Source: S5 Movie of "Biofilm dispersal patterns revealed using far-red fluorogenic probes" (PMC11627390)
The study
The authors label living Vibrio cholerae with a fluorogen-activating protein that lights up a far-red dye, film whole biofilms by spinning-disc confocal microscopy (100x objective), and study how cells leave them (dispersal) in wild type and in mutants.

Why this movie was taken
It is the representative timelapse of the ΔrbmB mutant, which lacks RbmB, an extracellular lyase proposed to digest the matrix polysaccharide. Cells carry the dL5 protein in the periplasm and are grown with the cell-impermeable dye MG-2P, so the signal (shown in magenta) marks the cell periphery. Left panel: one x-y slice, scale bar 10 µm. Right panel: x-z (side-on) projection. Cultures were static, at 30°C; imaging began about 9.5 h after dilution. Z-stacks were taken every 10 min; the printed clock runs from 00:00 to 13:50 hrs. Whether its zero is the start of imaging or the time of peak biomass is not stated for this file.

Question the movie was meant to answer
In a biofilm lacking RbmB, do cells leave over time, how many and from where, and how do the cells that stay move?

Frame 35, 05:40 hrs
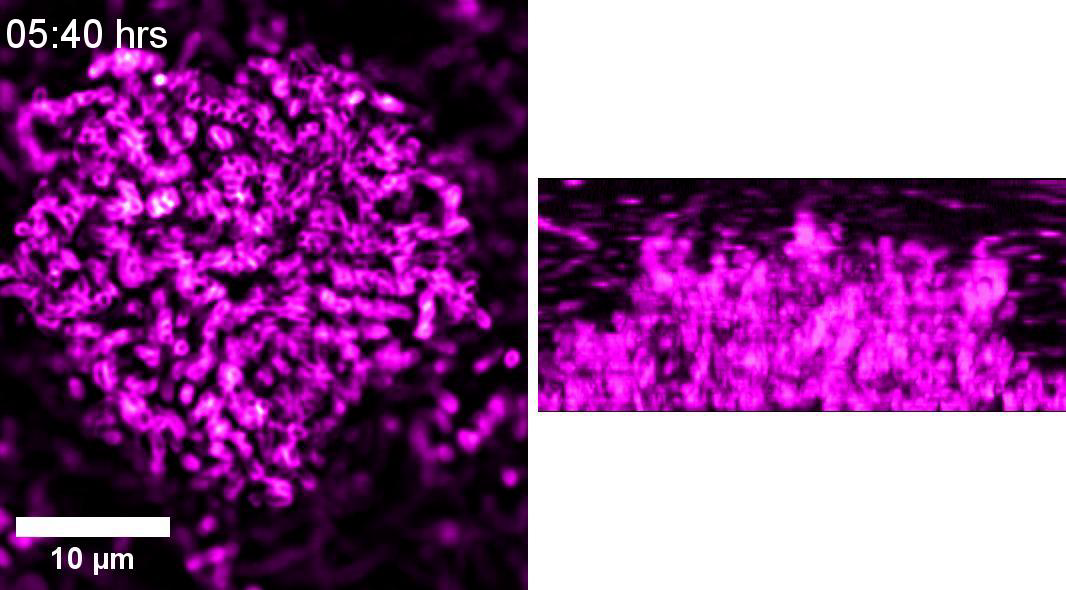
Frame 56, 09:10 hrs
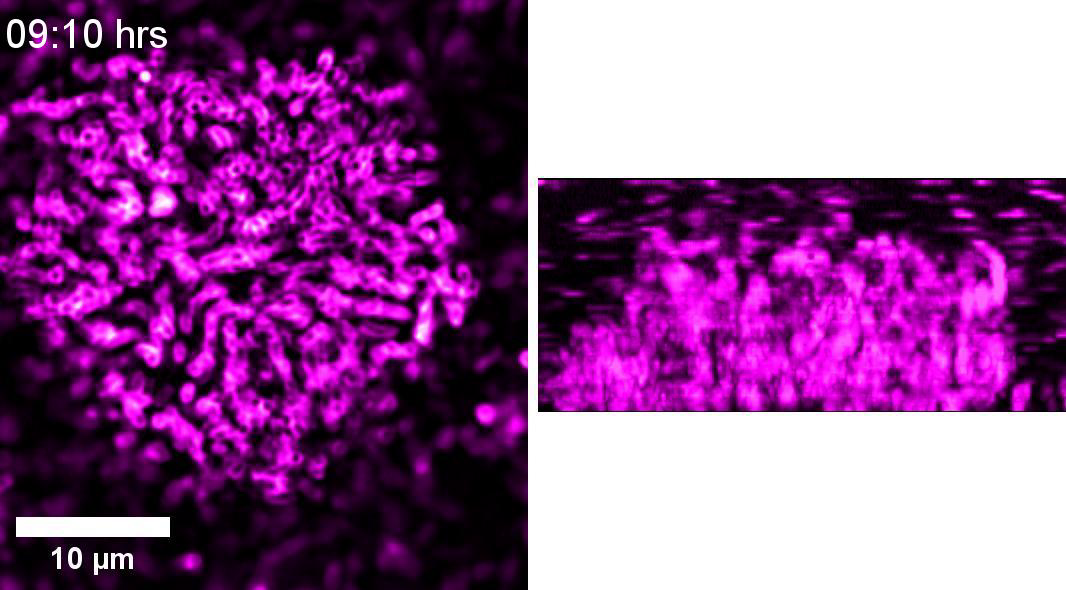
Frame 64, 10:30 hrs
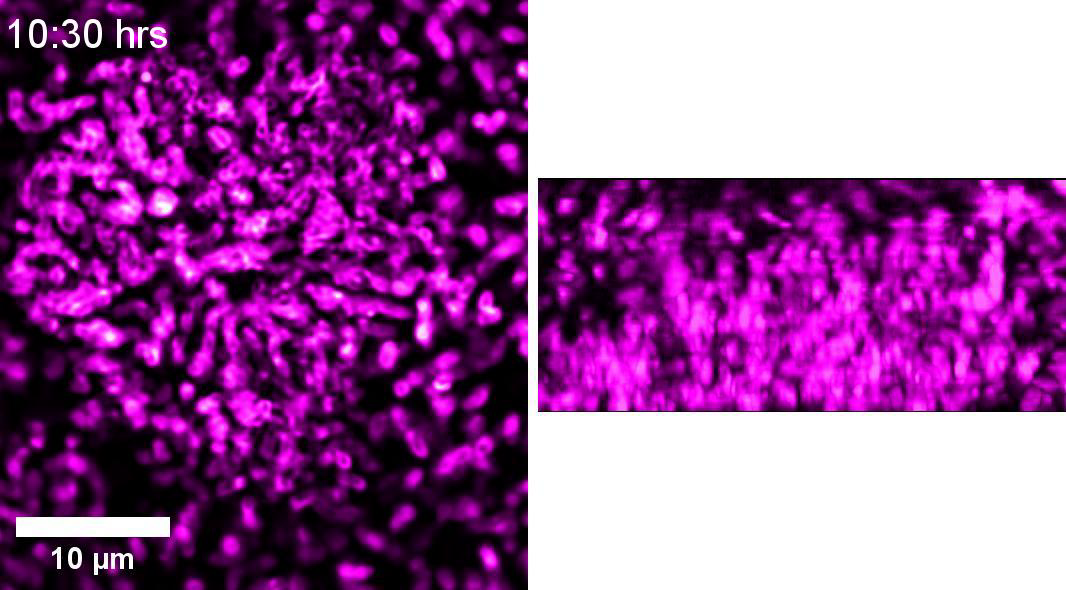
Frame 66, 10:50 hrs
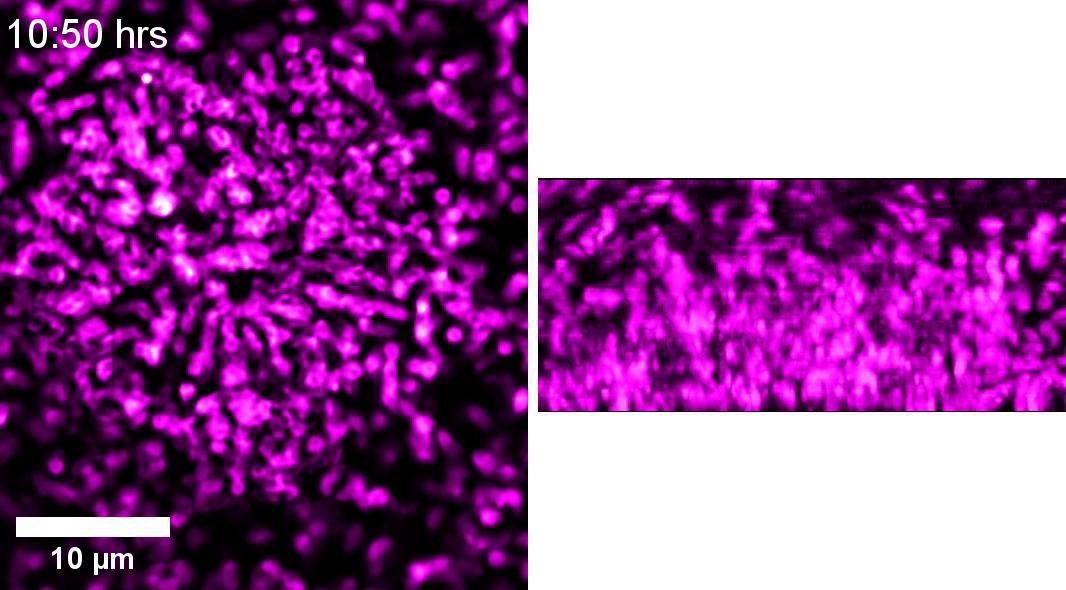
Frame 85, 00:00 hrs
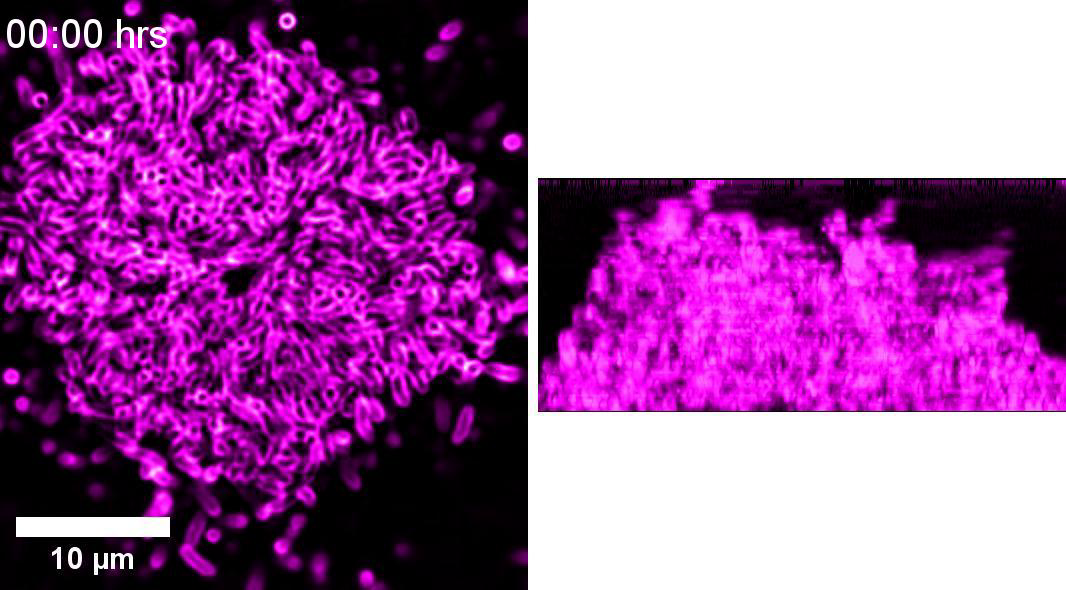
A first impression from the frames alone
Swimmers vanish before a slow crowd appears, within about 20 minutes. Seen: short horizontal streaks, probably cells crossing single planes, fill the fluid until about 09:10, are mostly gone by 09:20–09:30, and are replaced by 09:40 by cells spanning several planes. The mound shows no matching loss. Earlier notes record a similar switch in the study's wild-type movie at the same clock time. Inference: a culture-wide loss of motility (energy, oxygen or flagella), followed by drift or sedimentation, which is separable from VPS digestion. Because motility drops before cells accumulate, the swimmers did not simply slow down where they were. Established: V. cholerae can shed flagella when nutrients run out. Nothing here reports flagella.

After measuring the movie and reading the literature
Swimmers give way to a slow crowd
In four of five filmed strains, including three that disperse poorly, fast-moving cells around the biofilm are replaced within 10 to 20 minutes by a dense crowd of slower cells; in the fifth, the RbmA mutant, the fluid fills just as its biofilm collapses, but swimming speed was not measured in any of them.

What is untested comes first: swimming speed, oxygen, nutrients and flagella were not measured, no non-motile strain was filmed, frames are 10 min apart, and there is one movie per strain.

For hours the fluid around the ΔrbmB biofilm is crossed by cells that appear in only one optical plane each, as expected of swimmers caught during a z-scan. At 09:20 most streaks are gone from the side view (26 to 8); by 09:30 the fluid is full of cells spanning many planes. The bright cell count goes 8, 14, 40. The mound pattern does not jump, so focus is not the cause. The file loops four times, so this is one event.

The switch is clear in 4 of 5 full-length movies: ΔrbmB, wild type (09:30-09:40), ΔcheY (09:20) and ΔlapG (10:40). ΔrbmA (10:50) is partial. In these single movies it needs neither RbmB, LapG nor chemotactic steering. The reader's order, swimmers lost first and crowd second, is clear only in wild type (-8.1 SD, then +9.2 SD). It is weak in ΔlapG (-3.1) and ΔrbmB (-1.2) and not seen in ΔcheY or ΔrbmA. Slowing in place therefore remains possible outside wild type.

Other measurements went against a simple picture. Tall-object counts barely rise, ΔrbmB crowd cells do not stay put between frames, and mounds dim by about 2-10% at the switch, so some of the crowd may come from them. A late well-wide arrest or slowing fits best, at about 0.6; bulk fluid movement is the main alternative. The cause is unknown.

The paper mentions a planktonic surge as a masking problem and ascribes it to dispersal. It also reports that ΔrbmA biofilms lose a large fraction within 10-30 minutes at about 7 h, citing S6 Movie (Fig 5B). In that movie the collapse comes with the fluid filling, but starts one frame earlier (136, 117, 49), so which drives which is open. I give 0.3 to a shared culture-wide trigger. A wild-type step in Fig 2A deserves the same test.

Nearest known is sharp loss of swimming at high density with flagellar ejection in relatives (PMC6424402); motor block also impairs dispersal (PMC7768729). Searches found no report of this switch in biofilm movies. It is a new case of a known kind, useful mainly as a shared timing event that could confound late dispersal readings.

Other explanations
1. Slowing in place, with no separate arrival (0.2, a version of the main explanation). For: no gap in ΔcheY; smear plus Denoise.ai and top-hat filtering could hide dim swimmers and inflate the 1.6-3.8-fold rise. Against: WT fluid is nearly empty for one frame, so there the crowd came from elsewhere.

2. Bulk fluid movement, convection, plate handling or a neighbouring colony breaking up (0.2). For: sudden; WT's one clear frame fits a passing fluid mass; single-cell sinking, of order 0.1 µm/s (established order of magnitude, not measured), covers only tens of µm in 10 min. Against: 09:20-10:50 in every strain, with lasting loss of streaks in 4 of 5 movies.

3. Newly dispersed biofilm cells, as the Methods say of a planktonic surge (0.12). For: mounds dim 2-10% at the switch in 4 of 5, and collapse in ΔrbmA. Against: WT lost most of its visible mound hours earlier; jump is largest in ΔcheY, where mound loss is smallest.

4. Focus, bleaching, display or splice artefact (<0.03). Against: stable mound correlation and background; repeats only at whole loops.

Flagellar ejection as the specific cause of arrest: about 0.15 within the main explanation; no flagellar signal here.

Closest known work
Nearest: PMC6424402 (opened by keyword). Swimming drops sharply late in growth in Plesiomonas shigelloides (over 95% swimmers to OD 0.6, about 5% by OD 1.0) and V. fischeri, with flagellar ejection on nutrient depletion; relics also in V. cholerae. Same: population-wide loss of swimming at high density in polar-flagellated relatives. Differs: batch samples, no biofilm, no crowd, no V. cholerae speed curve in passages read. Left as new: the timing and abruptness of the switch around V. cholerae biofilms, and its coincidence with the ΔrbmA collapse.
PMC7768729 (opened by keyword): phenamil, which blocks the Na+ motor, impairs dispersal when added at 5 h; CheY3 reorientation needed. Differs: imposed block, no spontaneous late arrest in passages read.
PMC11627390 (source, opened): reports the planktonic surge and the ΔrbmA collapse, differently explained.
Abstract only: PMC12806025 (bacterial bioconvection plumes), PMC11789023 (metabolic activity and suspension flows), PMC10654082 (motility-loss mutations in long M9 culture), PMC4398553 (Na+-driven swimming). Searches: checks.

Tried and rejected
Mean fluid brightness as a motion-independent count: useful for WT, not decisive because filtering and clipping are nonlinear. Vertical correlation: too noisy in ΔrbmB. Tall-object count: does not rise in ΔrbmB or WT. Focus shift, splice and bleaching: rejected. 'Motility drops before cells accumulate' as a general rule: clear in 1 of 5 movies. 'Same clock time' across strains: WT, ΔrbmB and ΔcheY (09:20-09:30) but not ΔlapG and ΔrbmA (10:40-10:50).

